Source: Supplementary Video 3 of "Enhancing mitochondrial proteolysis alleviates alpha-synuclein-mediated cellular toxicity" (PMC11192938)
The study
The authors use budding yeast, human cells and mice to study human alpha-synuclein, a protein linked to Parkinson's disease, and its relationship to mitochondria. They use split GFP: one part (GFP1-10) sits in the mitochondrial matrix, fused to the matrix protein Grx5, and the other (GFP11) is fused to alpha-synuclein. Green fluorescence needs both parts to meet.

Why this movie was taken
It follows the split-GFP signal in live, log-phase yeast making alpha-synuclein constitutively, after adding CCCP, a drug used here to block import into mitochondria. Companion movies show untreated cells and CCCP-treated cells with a Grx5 split-GFP signal. Green: alpha-synuclein split GFP. Red: mitochondrial outer membrane (Tom70-mCherry according to the video legend). Single panel, 9 frames, 5 min apart, 40 min in total; CCCP added at time 0. No clock or scale bar is visible in the frames supplied.

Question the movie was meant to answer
What happens over time to the green signal in mitochondria when CCCP is present?

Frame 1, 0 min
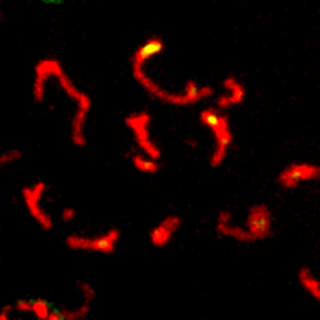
These budding yeast constantly make human alpha-synuclein tagged with GFP11, while their mitochondrial matrix holds Grx5 fused to GFP1-10. Neither part fluoresces usefully alone, so split GFP reports alpha-synuclein that has met the matrix partner. Proteins normally reach the matrix through the TOM and TIM23 channels, and the inner-membrane potential drives that step. CCCP carries protons across the membrane and collapses this potential, so new import should stall. The movie then asks what becomes of the complexes already inside. Split GFP is known to assemble almost irreversibly, so a fall would point to degradation, dilution or removal, though matrix acidification by CCCP or bleaching could also dim it.

At the moment of addition, the mitochondria still look like those of growing cells: Tom70 outlines long, curved, sometimes branched tubules alongside shorter pieces, with no general fragmentation. Split GFP is confined to foci. Two are strong, one at a tubule tip and one near the end of a thicker mitochondrion, and about eight weaker ones sit in other pieces, so roughly half of the separate Tom70 pieces carry a focus while some long tubules show none. Alpha-synuclein therefore accumulates locally and unevenly. Overlap with Tom70 places the foci at mitochondria but cannot resolve matrix from membrane. At the lower field edge a weak curved band overlaps mitochondria but also extends off Tom70, and may be autofluorescence or non-mitochondrial complex.

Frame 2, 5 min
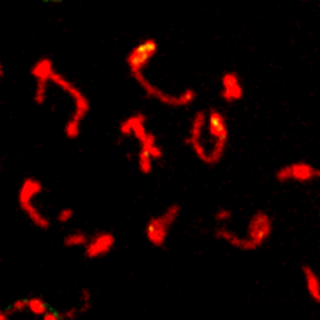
Within five minutes of CCCP, the mitochondria have already lost nearly half of their split GFP, while Tom70 stays bright. The brightest patch, at the tubule tip, has broken into several weaker spots spread through a thickened end, so part of its dimming may be complexes dispersing rather than disappearing. The second strong focus has lost about a third of its signal and stretched along its mitochondrion. Clear foci in the lower rod and in the mitochondrion at the side of the field have almost gone, whereas the small mitochondrion below has a faint focus that is now sharper. With import probably stalled, lost complexes would not be replaced. Matrix proteases such as Pim1 could be removing them: for another misfolded protein in yeast, split GFP in the matrix rises when Pim1 is impaired (PMC11189628). The edge band dims by about a quarter, so acidification, bleaching or movement out of focus may also contribute, but the mitochondrial foci fall further.

The network is also remodelling. Several mitochondria now have a bulky end on a thin tail, and one has opened into a loop. One rod looks divided, but two neighbouring pieces now appear joined or overlapping, so there is no general fragmentation. Uncoupling may drive this thickening, though ordinary tubule movement could explain some of it.

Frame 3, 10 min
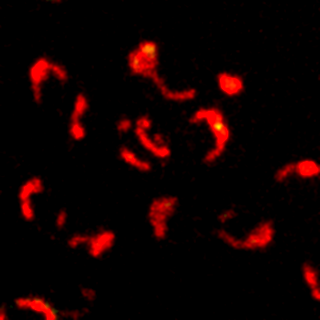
Split GFP keeps falling, by about a third overall, but at different rates in different mitochondria. The swollen tubule end that held the brightest patch has lost about half its signal and keeps two weaker spots. The mitochondrion below has lost its sharp focus, leaving a faint spot near its other end; Tom70 is also dimmer there, so a focal shift may contribute. The former loop, now a crescent, has lost nothing measurable from its compact focus, and the compact round mitochondrion carries a diffuse signal several times stronger than before, although still weak. Acidification or bleaching alone should dim all foci similarly, so the uneven change fits local clearance, dispersal or mitochondria turning into focus better than general dimming, perhaps with denser complexes resisting proteolysis.

The network is now breaking up in places: one long tubule has a gap, and the branched mitochondrion appears as separate pieces. In yeast, inner-membrane fusion needs membrane potential while outer-membrane fusion does not (PMC3500310), so Dnm1-driven fission probably continues with less opposition. Segments leaving the focal plane could mimic some breaks, and other tubules remain continuous. The swollen end has grown by roughly a third in area.

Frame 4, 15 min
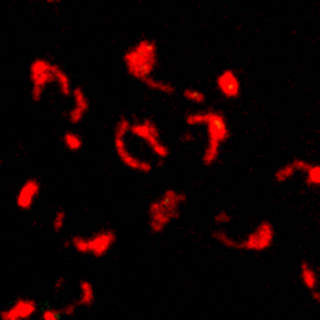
Mitochondria have now lost most of their concentrated split GFP, about a tenth of the starting signal remaining. The swollen tubule end keeps only faint traces, though Tom70 there is still strong. The compact focus in the crescent, the brightest survivor at 10 min, has faded to a weak, broader patch. Part of this drop may not be biological: the edge band beside the mitochondria falls by nearly two thirds in the same step, so a focal or imaging shift probably exaggerates it. Loss is still not uniform: the compact round mitochondrion has lost more than half its signal overall, but what remains is gathered into a clearer small focus, and a faint one sits in the separate tail piece. These could be residual complexes gathering or coming into focus, and do not by themselves show new import. Matrix proteolysis remains a plausible cause of the decline, but dispersal, acidification and bleaching are not excluded.

The swollen mitochondrion's tail now has a gap, and the lower part of the long tubule that broke at 10 min is itself in two pieces, consistent with fission. However, two fragments noted earlier now form one continuous arc, so that apparent break was probably partly out of focus, although rejoining is possible.

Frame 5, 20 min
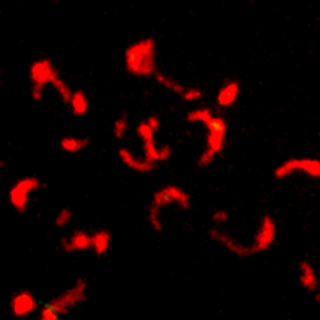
The fall in split GFP has slowed to under a tenth in this step, leaving a low residue in a few mitochondria. The crescent's patch is brighter than five minutes ago, by about two thirds, yet still less than half its 10 min signal. The edge band brightens as well, so part of this rise is probably focus rather than recovery. Faint spots persist in the mitochondrion below, in the swollen tubule end and, more weakly, in the small tail piece. The compact round mitochondrion's focus has faded, so its clearer spot at 15 min was not lasting recovery. The easily removed complexes have probably gone, leaving some that are cleared slowly or are poorly accessible to proteases. With signals this weak, small focal shifts matter.

The mitochondria keep rearranging in both directions. The long arc has lost its upper part as a separate piece, while its lower end now meets the neighbouring rod. The swollen mitochondrion's tail reaches the piece that seemed cut off, which weakens my reading of that gap as fission. Since uncoupling should block inner-membrane fusion, these new contacts are probably apposition, outer-membrane joining or tubules returning to focus.

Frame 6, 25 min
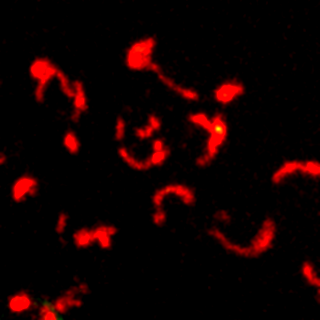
Most mitochondria still hold little split GFP, but the crescent again has a compact focus. Its peak is back near the 10 min level, although the total is only about two thirds of what it was then. Its complexes have therefore persisted through the dim interval and have probably regathered or returned to focus. Renewed import is unlikely while CCCP acts, though this frame cannot exclude it. Recovery from acidification should brighten other residues too, yet only the round mitochondrion shows a slightly clearer spot. The swollen tubule end keeps a faint diffuse patch, the mitochondrion below the crescent is fainter, and the small tail piece has almost lost its spot. Clearance is therefore incomplete, and a few complexes are at least slow to go.

The branched mitochondrion's central shaft now has a gap between an upper fragment and a rounded lower piece touching the arc, consistent with fission, although tilt out of focus could also hide the connection. The swollen mitochondrion's tail is continuous, further evidence that its earlier gap was not a lasting division.

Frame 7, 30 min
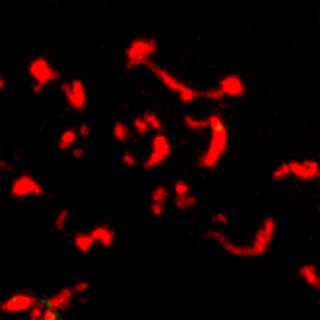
Split GFP resumes its decline in the crescent mitochondrion: its compact focus stays in the upper part but has lost about half its signal, while Tom70 around it remains strong. The 25 min brightening was therefore temporary, better explained by complexes moving through focus or briefly regathering than by restored import. The round mitochondrion, the arch below the crescent and the swollen tubule end have lost their faint signal almost entirely. The curved band at the lower field edge, which has overlapped mitochondria there since the start, brightens by about half in the same interval. General bleaching is therefore a poor explanation for the crescent's loss, and I would not read the overlap as new import. Slow proteolysis of a residual pool still fits, without excluding dispersal or focal change.

More mitochondria appear interrupted. The arch shows two pieces, the long arc has lost its middle, and the branched mitochondrion's fragments no longer connect. Fission unopposed by inner-membrane fusion could do this, but so could segments tilting out of focus, and the number of separate Tom70 pieces has risen only slightly. Conversely, a thin Tom70 bridge joins the swollen mitochondrion's tail to the round one, probably a tubule returning to focus or outer-membrane contact.

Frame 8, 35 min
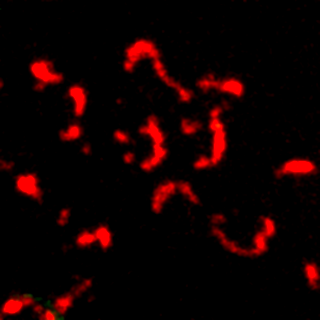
Split GFP is now almost gone from the well-resolved mitochondria. The crescent keeps only a faint trace at its upper focus, about a quarter of its 30 min signal, while its Tom70 remains strong, so its residual complexes are still being lost or dispersed. Slow matrix proteolysis without replacement by import remains the likeliest explanation, although a focal shift could contribute to the last step. The curved band at the lower edge keeps most of its brightness; less of it now lies over Tom70 and more beside it, as the mitochondria there have moved. A signal that stays put while mitochondria move past it is probably separate from the matrix pool.

The network has not simply fragmented further. The arch's two pieces meet again, and the central mitochondrion's upper pieces now join its thicker body. Because CCCP should block inner-membrane fusion, these links are probably tubules back in focus or outer-membrane contacts. The swollen end has opened into a slimmer, hooked tubule, so at least part of its bulk was probably a folded or end-on tubule rather than true swelling. Meanwhile, the bridge to the round mitochondrion has gone and the crescent's side arm is separate, which could reflect fission, lost contact or tilt.

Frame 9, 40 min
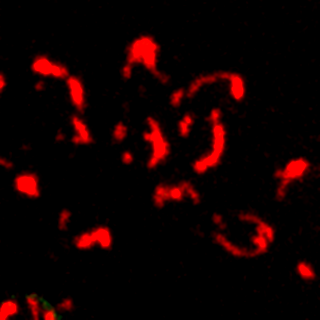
The mitochondria have now lost essentially all visible split GFP, with about 1% of the starting signal left: the crescent's last trace is effectively gone while its Tom70 stays strong. Only the curved band at the lower edge persists. The crescent's residual complexes were therefore slower to disappear rather than truly resistant. Across the movie, concentrated signal falls by about 90% within 15 minutes, then a small pool fades unevenly. That suggests matrix alpha-synuclein turns over quickly and needs continued import, with proteolysis the likely sink. Retained Tom70 argues against wholesale mitophagy. The companion movies support this: untreated cells keep their bright alpha-synuclein foci for 40 min, and CCCP-treated cells keep most of their Grx5 split GFP relative to Tom70. Acidification or bleaching is thus unlikely to explain the loss, although the Grx5 signal is partly saturated and could hide some dimming.

The network remains mobile rather than uniformly fragmented. The swollen mitochondrion is bulky again at its head and keeps only a stub of its long tail, while the round one now shows a thin curved tubule. The U-shaped mitochondrion forms a near-ring. Retraction, movement and focus could all contribute, so persistent fission is not established.

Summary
Split GFP reports human alpha-synuclein that has met Grx5-GFP1-10, normally in the mitochondrial matrix. Delivery there depends on the inner-membrane potential, which CCCP collapses, so the visible pool should reflect a balance between import and loss. At 0 min, the signal forms about ten uneven foci in roughly half of the Tom70-outlined pieces. Nearly half of the signal is gone by 5 min and about 90% by 15 min, although a dip in the edge signal suggests that focus exaggerates the 15 min drop. The crescent mitochondrion's focus is unchanged from 5 to 10 min, dips at 15 min, brightens through 20 and 25 min, halves at 30 min, is a trace at 35 min and is gone at 40 min, when about 1% of the starting signal remains. Matrix proteolysis without replacement is the likeliest cause, but the movie does not show it directly. Mitochondria meanwhile thicken, round up and separate or make contact. Separate Tom70 pieces rise from 16 to about 24 with unchanged total area; untreated cells also gain pieces, along with more mitochondrial area, so little of this can be assigned to CCCP. Tom70 persists, so the mitochondria themselves are not lost wholesale.

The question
With CCCP present, mitochondrial alpha-synuclein split GFP declines until essentially none is visible. The 0 and 10 min frames show the early loss, 20 and 30 min the dim, uneven residue, and 40 min its disappearance while Tom70 remains. In the untreated companion, bright alpha-synuclein foci last all 40 min, so the loss goes with CCCP. In the CCCP-treated Grx5 companion, signal relative to Tom70 falls only by about 8%, so general dimming by acidification or bleaching is an unlikely explanation. Display saturation there could hide some dimming, and each condition is one field. The loss fits blocked import plus rapid removal. In yeast, split GFP from another misfolded protein depends on import against Pim1 degradation and rises when Pim1 is impaired (PMC11189628). Dispersal and focal drift could still contribute, and faint signal may fall below the display threshold.

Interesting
First, alpha-synuclein complexes concentrate in only some mitochondria, and the crescent's focus outlasts brighter ones. Local assemblies may differ in protease access. The unevenness is clear, its cause uncertain. Three-dimensional imaging, FRAP and a Pim1 mutant would test this.

Second, one tubule's end grows by about a third in area within 10 min as its bright patch spreads, but it opens into a slimmer hooked tubule at 35 min and is bulky again at 40 min. Part of the swelling is therefore probably folding or an end-on view. Uncoupling may still remodel the inner membrane and disperse complexes, but the link is unproven. A separate matrix marker, electron microscopy and cells without alpha-synuclein would test it.

Third, a curved band at the lower edge, partly off Tom70, outlasts the matrix foci. It dips at 15 min, recovers, and ends near four fifths of its starting brightness, which argues against general bleaching. It could be autofluorescence or complexes formed outside mitochondria, perhaps from unimported Grx5-GFP1-10. Untreated cells show similar curved signal, so CCCP need not create it. I am confident it persists, not what it is. Cells lacking GFP11, spectral imaging and fractionation would identify it.

